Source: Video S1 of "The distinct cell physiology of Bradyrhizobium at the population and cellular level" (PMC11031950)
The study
The authors measure the growth physiology and cell cycle of four isolates of Bradyrhizobium, slow-growing soil bacteria used as soybean inoculants, with growth curves, colony counts, microscopy and pairwise competition.

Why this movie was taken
It is a representative time-lapse made to follow the cell cycle in single cells. Bradyrhizobium japonicum E109 from an exponentially growing culture was placed on a sealed AG-agar slide at 28°C and imaged with a 63x oil objective. There is one greyscale panel; no fluorescent marker is described. Green, yellow and red arrows were added by the authors to sort cells by what they do during the film; they stay at fixed positions. The clock at upper left is in hours:minutes and runs from 00:00 to 46:50. The legend says one image every 30 min, but the clock and frame count (282) suggest about 10 min per frame. Scale bar 5 µm.

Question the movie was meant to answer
How do individual cells grow and divide over time on agar, and how do cells in the same field compare?

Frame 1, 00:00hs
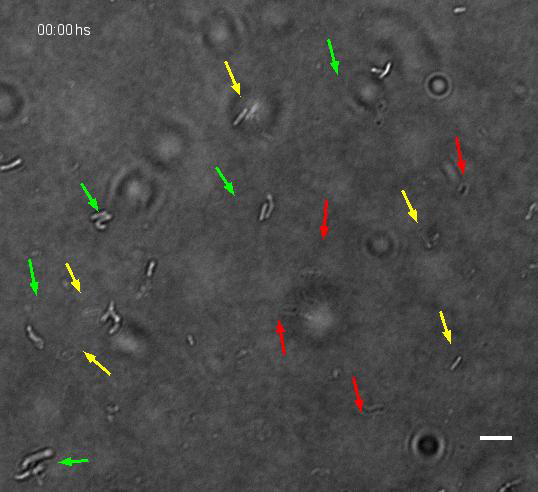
Each rod here is a Bradyrhizobium japonicum cell, an alphaproteobacterium that lives free in soil or fixes nitrogen inside soybean nodules. In related Hyphomicrobiales such as Agrobacterium, new wall is inserted mainly at one pole, so the young end extends while the old-pole half stays largely inert, and constriction then yields siblings that can differ in size and age. Bradyrhizobium probably grows this way, but unlabelled light microscopy cannot show wall insertion directly. Its cycle takes many hours, which is why nearly two days are filmed. Agar holds daughters beside their mothers, so each microcolony records its own lineage, and the film can test whether cells from one culture grow in step.

At time zero the population is sparse: single rods about 2–4 µm long, pairs and small clusters, with no microcolonies yet. Bent or two-lobed rods may be approaching division, and side-by-side pairs may be recent siblings. Rods meeting at their ends in a Y could be daughters still touching or cells stuck by polar adhesins; one frame cannot separate these, or exclude true branching. Several cells lie out of focus at other depths, so faintness does not mean poor health. Growth, dormancy and death are not yet distinguishable.

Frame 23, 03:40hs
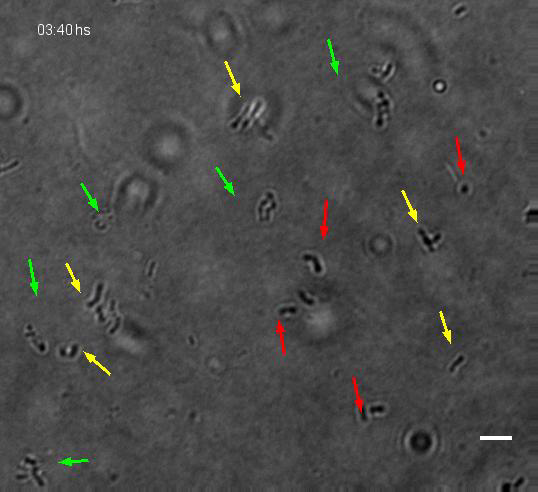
At least one cell completed division in this interval. The rod at the lowest red arrow was a single, gently curved cell about 4.2 µm long, still continuous at 02:20. By 02:30 a gap splits it into two nearly equal halves of about 2 µm, already tilted, and by 03:20 these have swung nearly to a right angle. The bend therefore marks the division site: hydrolases probably cut the septal wall unevenly, so the halves parted within ten minutes while a last link could serve as a hinge. The further swing over the next 50 minutes fits daughters growing against the agar, but a quick first snap cannot be excluded at this frame interval.

The bent rod near the centre also folds more sharply and turns, so it may be at a similar stage. The lone rod at the lower right-hand yellow arrow stays a single cell, lengthening only from about 2.7 to 3.1 µm, so the cells are already out of step. Cells that seem to appear, vanish or darken mostly reflect focus changes, so the extra lobes elsewhere cannot yet be counted as divisions.

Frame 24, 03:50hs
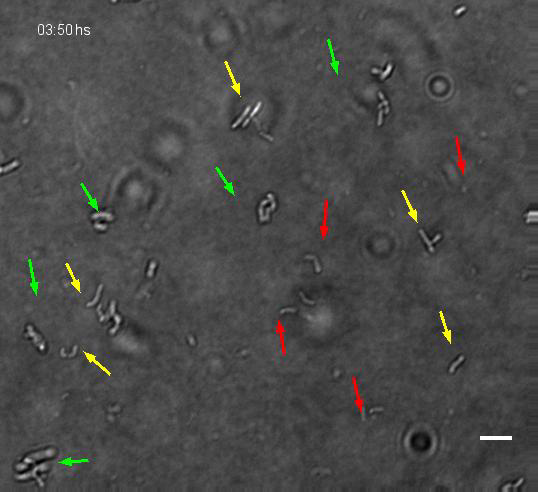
No growth or division can be read from these ten minutes, which is expected for a cell whose cycle takes hours. Nearly every rod switches from dark to bright at once while keeping its place, so this is a change of focus, not a physiological response. The lower-left cluster looks larger only because cells at its depth have sharpened, and the cell by the right-hand red arrow has faded out of plane rather than lysed.

The new plane does help test earlier readings. The two halves at the lowest red arrow keep their gap and near-right angle, which supports a completed division. The folded rod near the centre still looks continuous around its bend, so its daughters have probably not separated. In the Y at the right-hand yellow arrow, a short cell meets a longer rod slightly short of its end. That could be a sibling that slid along as it grew, or a cell attached by its pole; true branching remains possible.

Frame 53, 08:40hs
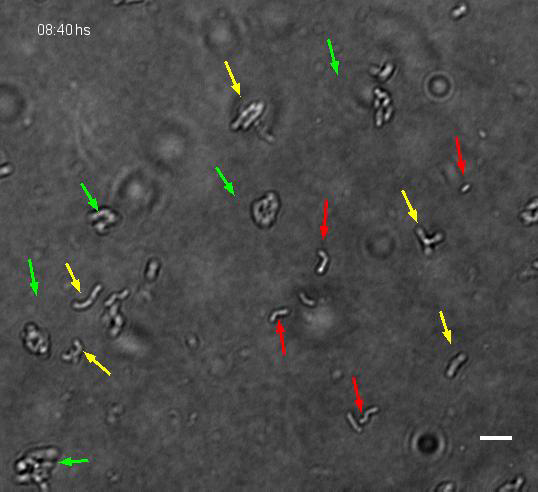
The population is pulling apart: some lineages are building microcolonies while neighbours on the same agar have yet to divide. The clusters near the central, left and upper-right green arrows widen and fill, and the colony on the far left turns from a narrow chain into a rounded patch about twice its former area, so daughters are probably being added and held side by side. Refocusing near 06:20 prevents exact counts.

One isolated cell completes a division in this window. At the lower of the two left yellow arrows, a U-shaped cell kinks at its base by 06:30, and from 07:30 its two arms slide past each other until they cross like an X. At the upper left yellow arrow, the curved rod reaches roughly 5 µm and narrows at its bend by 07:50, probably where it will septate. The lone rod at the lower right lengthens from about 3.2 to 4 µm without dividing.

The daughters at the lowest red arrow keep growing to nearly 4 µm each. The right-hand one bends, mostly at the end facing its sister. That end is its new pole, so this fits polar growth without proving it.

The folded central rod still has not visibly separated, weakening my suggestion that it was near division. The short cell at the right-hand red arrow reappears with focus but shows no clear growth, so lysis remains unlikely; slow growth or dormancy is possible.

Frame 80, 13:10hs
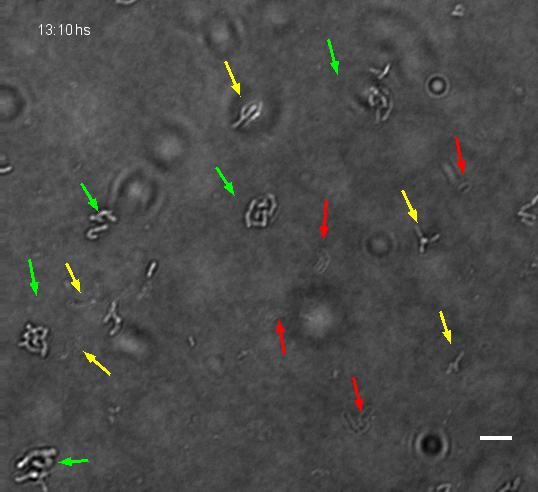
The slower lineages are now dividing while the microcolonies keep growing. At the upper of the two left yellow arrows, the curved rod separates at its bend: the site narrows to a gap between about 10:50 and 11:30, leaving daughters of roughly 4.2 and 2.4 µm. The split is clearly off-centre, as expected if the two halves of the mother grew unequally. The lone rod at the lower right-hand yellow arrow lengthens to about 4.5 µm, kinks at 11:10 and carries an offset lobe by 11:40; by 13:10 it is a slender Y. It has probably divided, with one daughter sliding past the other because the agar and end contact block straight extension. A branch cannot be excluded. At the lower left yellow arrow, the daughters of the earlier division come to lie parallel by 09:50, and the right one pinches into two from about 12:00.

In the central microcolony, rods bend around one another as the cluster lengthens, and the left one opens into separate groups. Growing cells are probably pushing kin apart against weak adhesion.

The folded cell at the upper central red arrow nearly keeps its length, about 2.5–2.7 µm, and its angle through 12:40, so its growth is very slow or arrested. In the sharper plane at 12:50–13:10, a gap separates the right limb of the right-hand Y from its bright centre, so that limb is probably a separate cell rather than a branch. The widespread fading at 13:10 is a focus change, not lysis.

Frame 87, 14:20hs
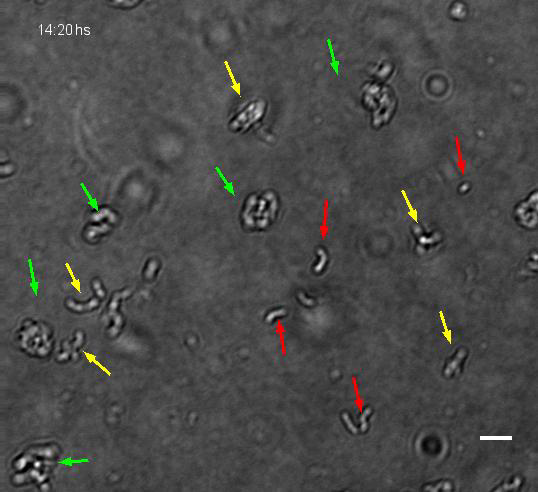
Growth over these 70 minutes is too small to measure. Most colonies keep their outlines until 14:00, then look thicker by 14:10 because the focal plane shifts, not because the cells swell or multiply. The new plane brings the isolated families back into view.

At the upper of the two left yellow arrows, the long curved daughter and its shorter sister reappear, still separated at the former elbow. The gap has lasted about three hours, which confirms a completed, unequal division, as expected if one pole does most of the growing.

The cells at the central red arrows return as intact, short bent rods, and the one at the right-hand red arrow is still a compact body under 2 µm. Their intact outlines argue against lysis and fit arrest or very slow growth, but cannot prove viability. Because they lie on the same agar as expanding microcolonies, cell history or damage probably matters more than a general nutrient shortage.

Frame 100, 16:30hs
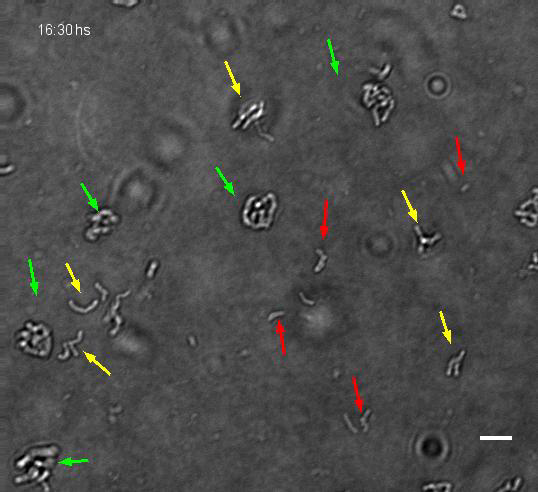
The slower lineages look like small families of separate cells, and growth over these two hours is modest. Sharper focus from 14:40 accounts for the sudden thinning of the rods, so the cells have not shrunk.

At the lower-right yellow arrow, two slender rods lie side by side, staggered along their length. This favours division with one daughter sliding past its sister over a true branch, although they may still touch. At the upper of the two left yellow arrows, both sisters of the 11:30 division have grown: the long arc to about 6 µm and the bent short one from about 2.4 to 3.5 µm. The arc may be nearing its next division. At the lowest red arrow, the right-hand daughter develops a kink and then an offset fork between 14:40 and 16:30, so it has probably divided in turn and is not arrested.

The central microcolony broadens slightly and its interior fills gradually after 15:00, probably because enclosed rods keep elongating and are pressed together or tilted out of plane. New cells cannot be counted there. The lower central red-arrow cell does not lengthen, while the upper one begins to show a small knob at its fold, so very slow growth fits the upper cell better than full arrest.

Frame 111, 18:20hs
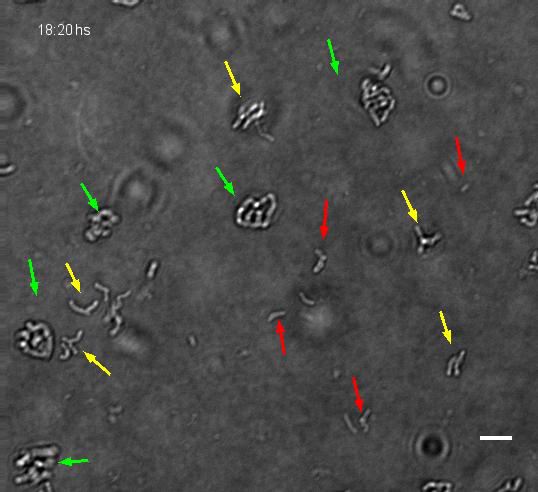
The microcolonies now change shape by rearranging as well as by growing. The central one keeps a compact, ring-like outline through 18:00, then lengthens by about 0.6 µm by 18:20 as its left corner pushes out and its inner rods lie more nearly parallel. Wall growth is too slow to widen the colony this much in 20 minutes, so elongating rods probably built up pressure against their neighbours and the agar, then slipped when a contact gave way. The upper-right microcolony also extends along its upper left side and fills with more closely aligned rods, consistent with continued elongation, though divisions inside it cannot be counted.

The arc at the upper of the two left yellow arrows starts to divide. It sharpens into a V by 18:00, and by 18:20 a short spur sticks out past the vertex, as the end of one daughter begins to slide past the other. No gap is visible yet. The paired rods at the lower-right yellow arrow barely change.

The lower central red-arrow cell stays the same length, but the upper one carries a clear knob at its fold by 18:20. An offset at a bend marked division in other lineages, so this cell may be dividing very slowly.

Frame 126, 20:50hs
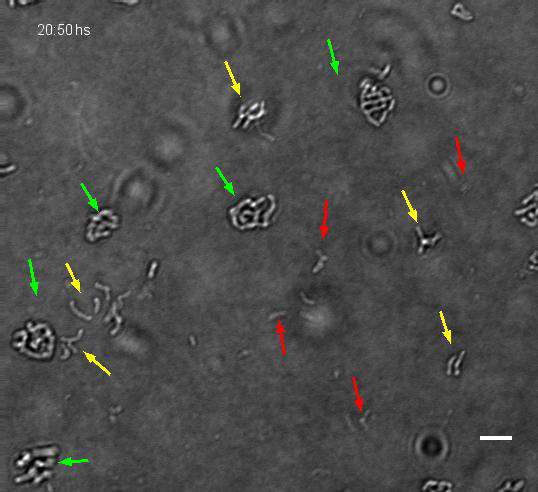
The long arc at the upper of the two left yellow arrows now divides, the event expected since 16:30. The spur at its vertex lengthens until 19:00, and by 19:10 a gap separates the arms, leaving daughters of roughly 4.5 and 2.5 µm. The shorter one then swings until it stands nearly upright beside its sister by 20:50. The split falls off-centre, which fits unequal division, and the swing probably reflects one side of the septum releasing first, followed by growth against the agar. This cell had separated from its own sibling by 11:30, so about seven and a half hours passed between its divisions. That sibling, born shorter, has reached about 4 µm without dividing.

The central microcolony extends by a further 0.7 µm, mostly on its left side and more gradually than in its earlier slip, so growth can explain much of it. In the upper-right one, inner rods pack into parallel rows, as expected when elongating cells align under confinement.

The red-arrow cells fade without visible rupture, probably from focus drift. Even so, the knob on the upper central one grows into a side lobe by 20:50, which favours slow growth or a slow division over arrest.

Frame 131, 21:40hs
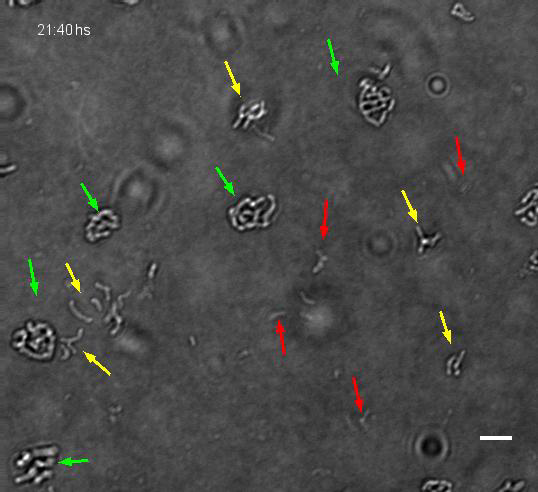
The newly separated sisters at the upper of the two left yellow arrows are still settling into place. The shorter daughter, nearly upright at 20:50, has leaned over and drawn away from the end of its sister by 21:40, so the gap at the old division site is wider. Any remaining wall link between them has probably been cut, freeing the daughter to shift as it grows and as agar contacts give way. The movement is too large for 50 minutes of elongation alone.

At the lower-right yellow arrow, the straighter, right-hand sister parts from a short piece at its lower end: a neck there by 20:50 opens into a gap by about 21:40, leaving a round body about 1 µm across. This is probably a very unequal division, though a longer daughter tilted on end would look the same. The left sister becomes more bent and sits closer from about 21:20, either because a septum is forming, as at earlier elbows, or because it is buckling against its neighbour.

The microcolonies keep almost the same outlines, as expected for such slow growers over this time. The red-arrow cells brighten and fade with focus but do not measurably grow.

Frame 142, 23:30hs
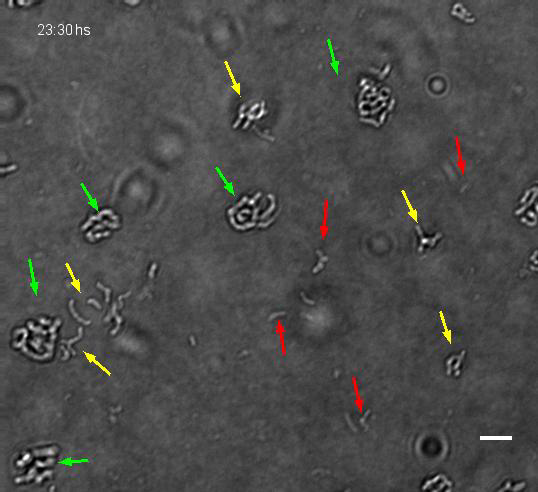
The microcolonies are active on two timescales: slow elongation and quicker rearrangement of the packed rods. In the lower-left colony beside the yellow-arrow cells, the upper right edge pushes outward by nearly 1 µm between 22:20 and 22:40 and then holds. This was probably a rod slipping free after pressure built up, since wall growth alone would be slower. The left colony spreads sideways more gradually, while the central one opens into nested, curved rods, as expected when elongating cells bend under confinement.

In the upper-right colony, the parallel rows break into shorter, less ordered segments and the pointed lower end turns blunt from about 22:40. Divisions followed by buckling could explain this, but so could tilting, and no septum is resolved.

The pair at the lower-right yellow arrow closes into a compact, looped group above its short basal piece. The bent member may have divided, though contact hides any gap. The lower central red-arrow cell shows no growth. The right-hand one, faint here, looks slightly longer than before, about 1.6 µm, but a cell tipping flat would look the same.

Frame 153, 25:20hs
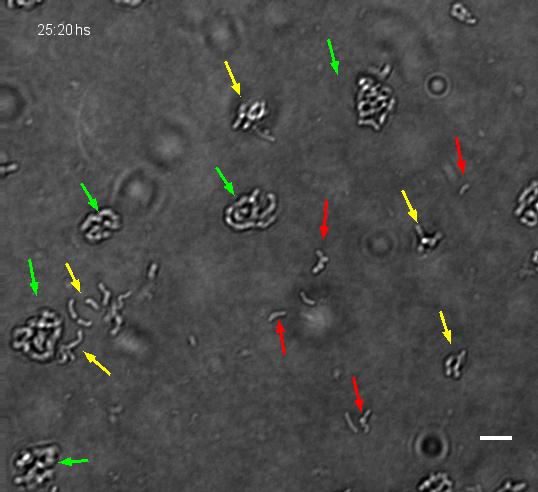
The long daughter left by the 19:10 division now divides again. It lengthens from about 4.5 to 5.8 µm by 23:30, kinks at its lower third, and by 24:00–24:20 a break separates arms of roughly 3.2 and 2.4 µm. The interval is about five hours, and the split is again off-centre. Its shorter sister has stayed at about 2.5 µm since 19:10, so two siblings born together differ sharply in growth. In Sinorhizobium, division also leaves a slightly smaller daughter whose chromosome segregation starts later (PMC7822825); birth size or pole history could produce the difference here.

The neighbouring lower-left microcolony pushes its upper edge out by about 1–1.5 µm, mostly between 23:50 and 24:20, then nearly holds. This repeats the earlier pattern: rods elongate steadily, but the packed colony yields in steps. The lower-left-corner colony breaks up into shorter segments by 25:20, which could be division or tilting. The central colony bulges slightly on its left side.

The red-arrow cells sharpen with focus. The lower central one keeps its length, but the right-hand one is now a curved rod of about 1.9 µm, against about 1.1 µm at 16:30 in similar focus. It has probably grown very slowly, unless it tipped flat.

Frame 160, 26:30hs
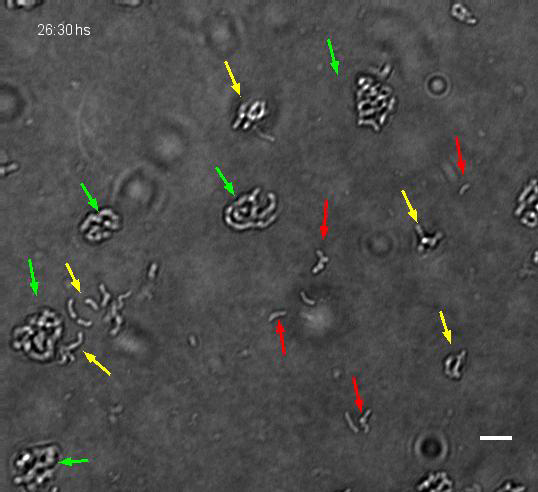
The system changes little over these 70 minutes, and that stability helps confirm the latest division. At the upper of the two left yellow arrows, the break that opened by 24:20 between the long arc and its shorter lower arm persists through to 26:30, which makes true separation more likely than a passing bend. The daughters have barely moved apart, unlike the earlier pair that swung open within about an hour. Their new poles are probably still close together, held by agar contact or a remaining wall link, and have not yet grown enough to push each other away. The short daughter of the 19:10 division is still about 2.5 µm. The bent sibling from 11:30 narrows at its elbow, setting off a short upper arm, so it may be dividing at last.

The microcolonies keep nearly the same outlines, including the neighbouring lower-left one that pushed outward before 24:20. Their rods are probably still elongating, but by too little to resolve here, with no new slip. The pair at the lower-right yellow arrow remains a compact loop without a clear new gap. The red-arrow cells also hold their lengths, but over so short an interval that does not distinguish arrest from slow growth.

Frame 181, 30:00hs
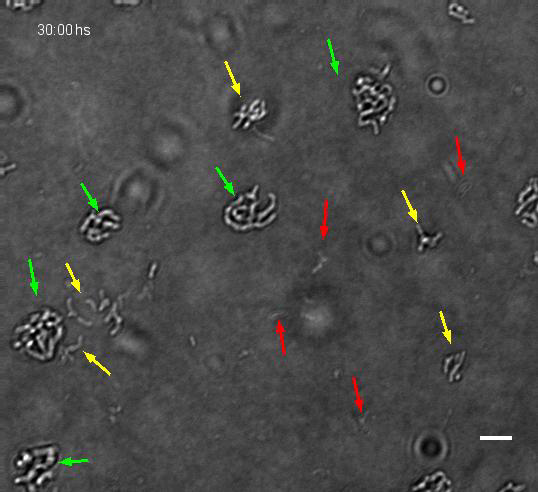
Isolated families keep dividing over these three and a half hours, while the microcolonies almost stop expanding and only shuffle their packed rods. At the upper left yellow arrow, the bent sibling from the 11:30 division parts at its elbow by about 28:00 into a short upper piece and a longer lower one. Its long sister had already divided by 19:10, so the shorter-born cell took roughly twice as long. The upper arm of the latest split grows a side lobe at its lower end from 27:20, perhaps the next division.

At the lower-right yellow arrow, the compact loop loosens after about 27:20 and by 30:00 looks like several staggered rods beside the round basal body. This supports an earlier division of the bent member, although sharper optical separation contributes.

The upper-right colony changes most among the microcolonies: its upper left edge moves out by less than 1 µm and the single rod at its blunt lower end projects further, probably squeezed outward as its neighbours elongate. The central and left colonies keep nearly the same outlines, though growth out of plane could be missed.

The red-arrow cells nearly vanish by 30:00, but slender yellow-arrow cells fade alongside them, so focal drift is likelier than lysis. Their growth cannot be judged here.

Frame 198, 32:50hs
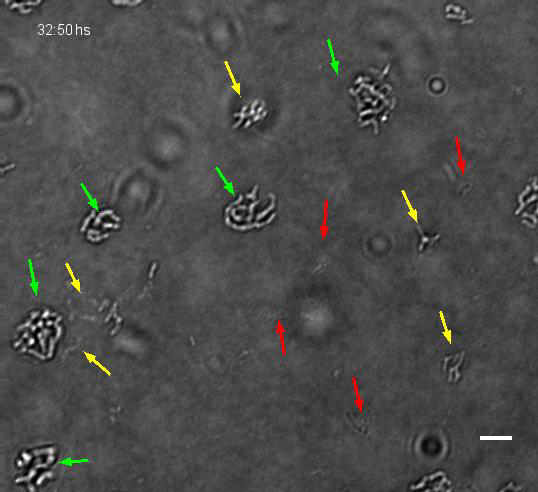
The microcolonies hardly expand over nearly three hours, yet isolated cells still move and perhaps grow. At the lower-right yellow arrow, the round basal body beside the long rod turns into a short rod between about 31:00 and 31:30, and by 32:40 it forms one prong of a fork with its neighbour. The cell has probably tipped flat or elongated; a focus shift near 31:10 exaggerates the change, but the fork persists afterwards. At the left yellow family, the lower daughter of the 24:00 division rotates away from its sister between 30:00 and 31:40, as if its last attachment had loosened, before the cells fade.

The central, left and lower-left colonies keep almost the same outlines. Their rods may be elongating too little to resolve or adding length out of plane, or growth may be slowing as crowding and the sealed slide limit oxygen or nutrients; nothing here separates these. In the upper-right colony, the upper left edge becomes more ragged and moves by about half a micrometre at most.

The upper central red-arrow cell reappears at 30:30–31:00 as an intact, lobed body, so its earlier fading was not lysis. In the right-hand Y, sharper focus at 31:30 again shows a gap between the right limb and the bright centre, so at least that limb is a separate cell.

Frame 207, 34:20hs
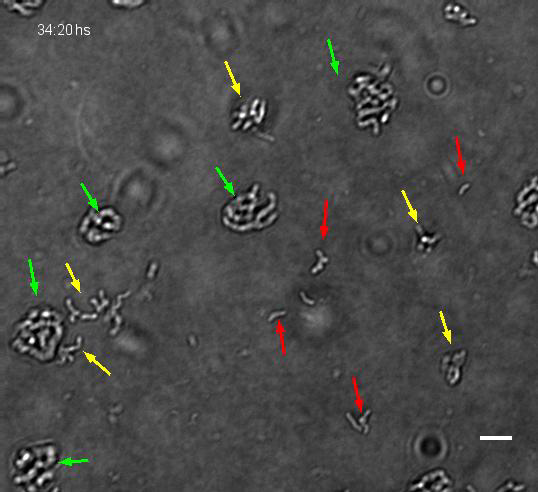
The main finding here is about survival: the slow or non-growing cells are still intact after more than 34 hours. They stay faint until 34:00, apart from a brief return near 33:20, then sharpen together by 34:20 when the focus shifts. The lower central red-arrow cell returns as a short bent rod of the same length as a day earlier, the upper one with its side lobe, and the right-hand one as a curved body about 2 µm long, all with continuous outlines. This argues against lysis and fits arrest or very slow growth, though an intact envelope does not prove viability. The lowest red-arrow group returns as a V whose right arm is still forked, with no sign of further division since that fork formed.

The left yellow-arrow family reappears as several short segments, consistent with its earlier off-centre divisions, though some ends may still touch. The microcolonies barely change through 34:00; their later thickening is optical, so no growth burst can be inferred.

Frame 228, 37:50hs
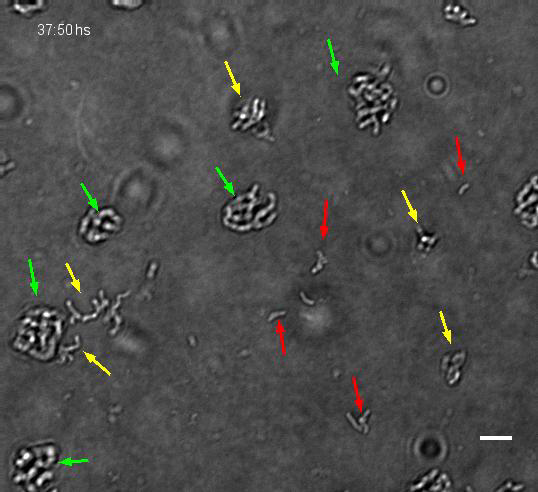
The clearest event is sudden. In the small cluster at the upper-centre yellow arrow, the single straight rod projecting from the lower edge buckles between 34:40 and 34:50: a bent limb appears beside its base, enclosing a small gap that persists to 37:50. Wall growth cannot do this in ten minutes, and neighbouring cells stay equally sharp across the step. Pressure stored among the packed rods was probably released as a slip, or a partly cut septum gave way and a daughter pivoted on it. No septum is resolved, so I cannot choose between these. Inside the same cluster, a lower rod also reaches toward its neighbour between about 35:40 and 37:30.

The large microcolonies keep nearly the same outlines. Rods inside the lower-left colony shift, and at the base of the upper-right one two rods that met in a corner open into a fork by 37:50, so packing still relaxes or some cells still elongate, without net expansion.

The central and right-hand red-arrow cells hold their length and shape, apart from brief focus fading near 37:20, extending their arrest or very slow growth.

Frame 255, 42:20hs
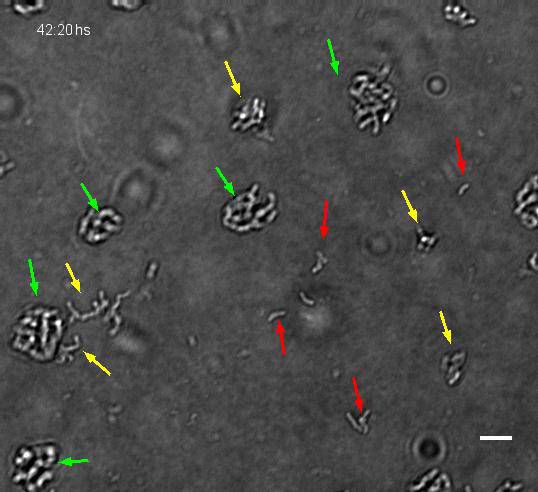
Expansion has stopped across the field, in fast and slow lineages alike. Over these four and a half hours, close to the five-hour interval between divisions in the left yellow lineage, the central, left and upper-right microcolonies change area by only a few percent and no isolated cell separates. Because isolated families stall along with packed colonies, crowding alone is a poor explanation. A slide-wide limit is more likely, such as falling oxygen for this respiring bacterium, nutrient depletion or accumulated light damage, though growth out of plane could hide some activity.

The packed rods are not quite still. In the lower-left colony, inner rods swing into line by about 40:00, perhaps from slow elongation or relaxing contacts, while its edge barely advances. In the central colony, an outer rod at its lower right draws apart from the curved rod beneath it from about 40:40, leaving a gap. This could be a late separation or a slip. The bent limb at the upper-centre cluster stays in place without clear extension.

The red-arrow cells remain intact and unchanged, but now that their neighbours have stalled too, this interval adds little evidence for a distinct arrest.

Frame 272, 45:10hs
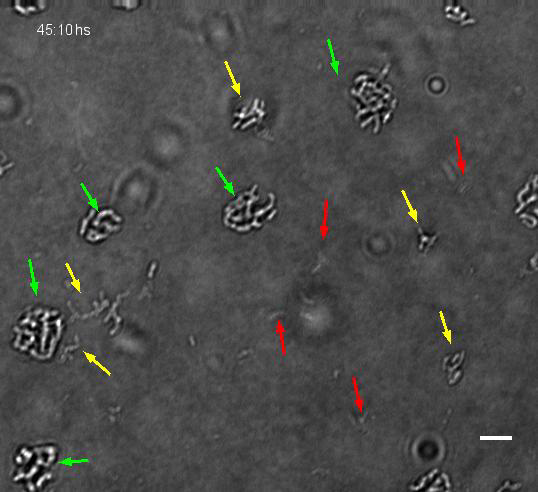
The standstill continues. No colony edge advances from 42:20 to 44:40 and the isolated families keep their arrangement. Since 37:50 this has lasted about seven hours, longer than the fastest interval seen between divisions, about five hours, though not than a slower one of seven and a half. A pause between divisions is therefore a weaker explanation, and because all lineages stall together a slide-wide limit, such as oxygen or nutrients, fits better, though the cause is not shown. The exception is inside the central colony, where the rods at the lower right keep changing shape and the gap between them widens slightly, so a few cells may still be separating or slipping.

By 45:10 the red-arrow cells nearly vanish while the microcolonies stay sharp. Isolated cells at several sites fade together within 30 minutes, so focal drift is much likelier than simultaneous lysis. The colonies probably lie at a slightly different depth or are more than one cell thick, so some earlier growth may have been upward and missed.

The left yellow-arrow family remains a zigzag chain of short segments, probably sisters still touching at their poles, rather than a packed colony like its neighbour.

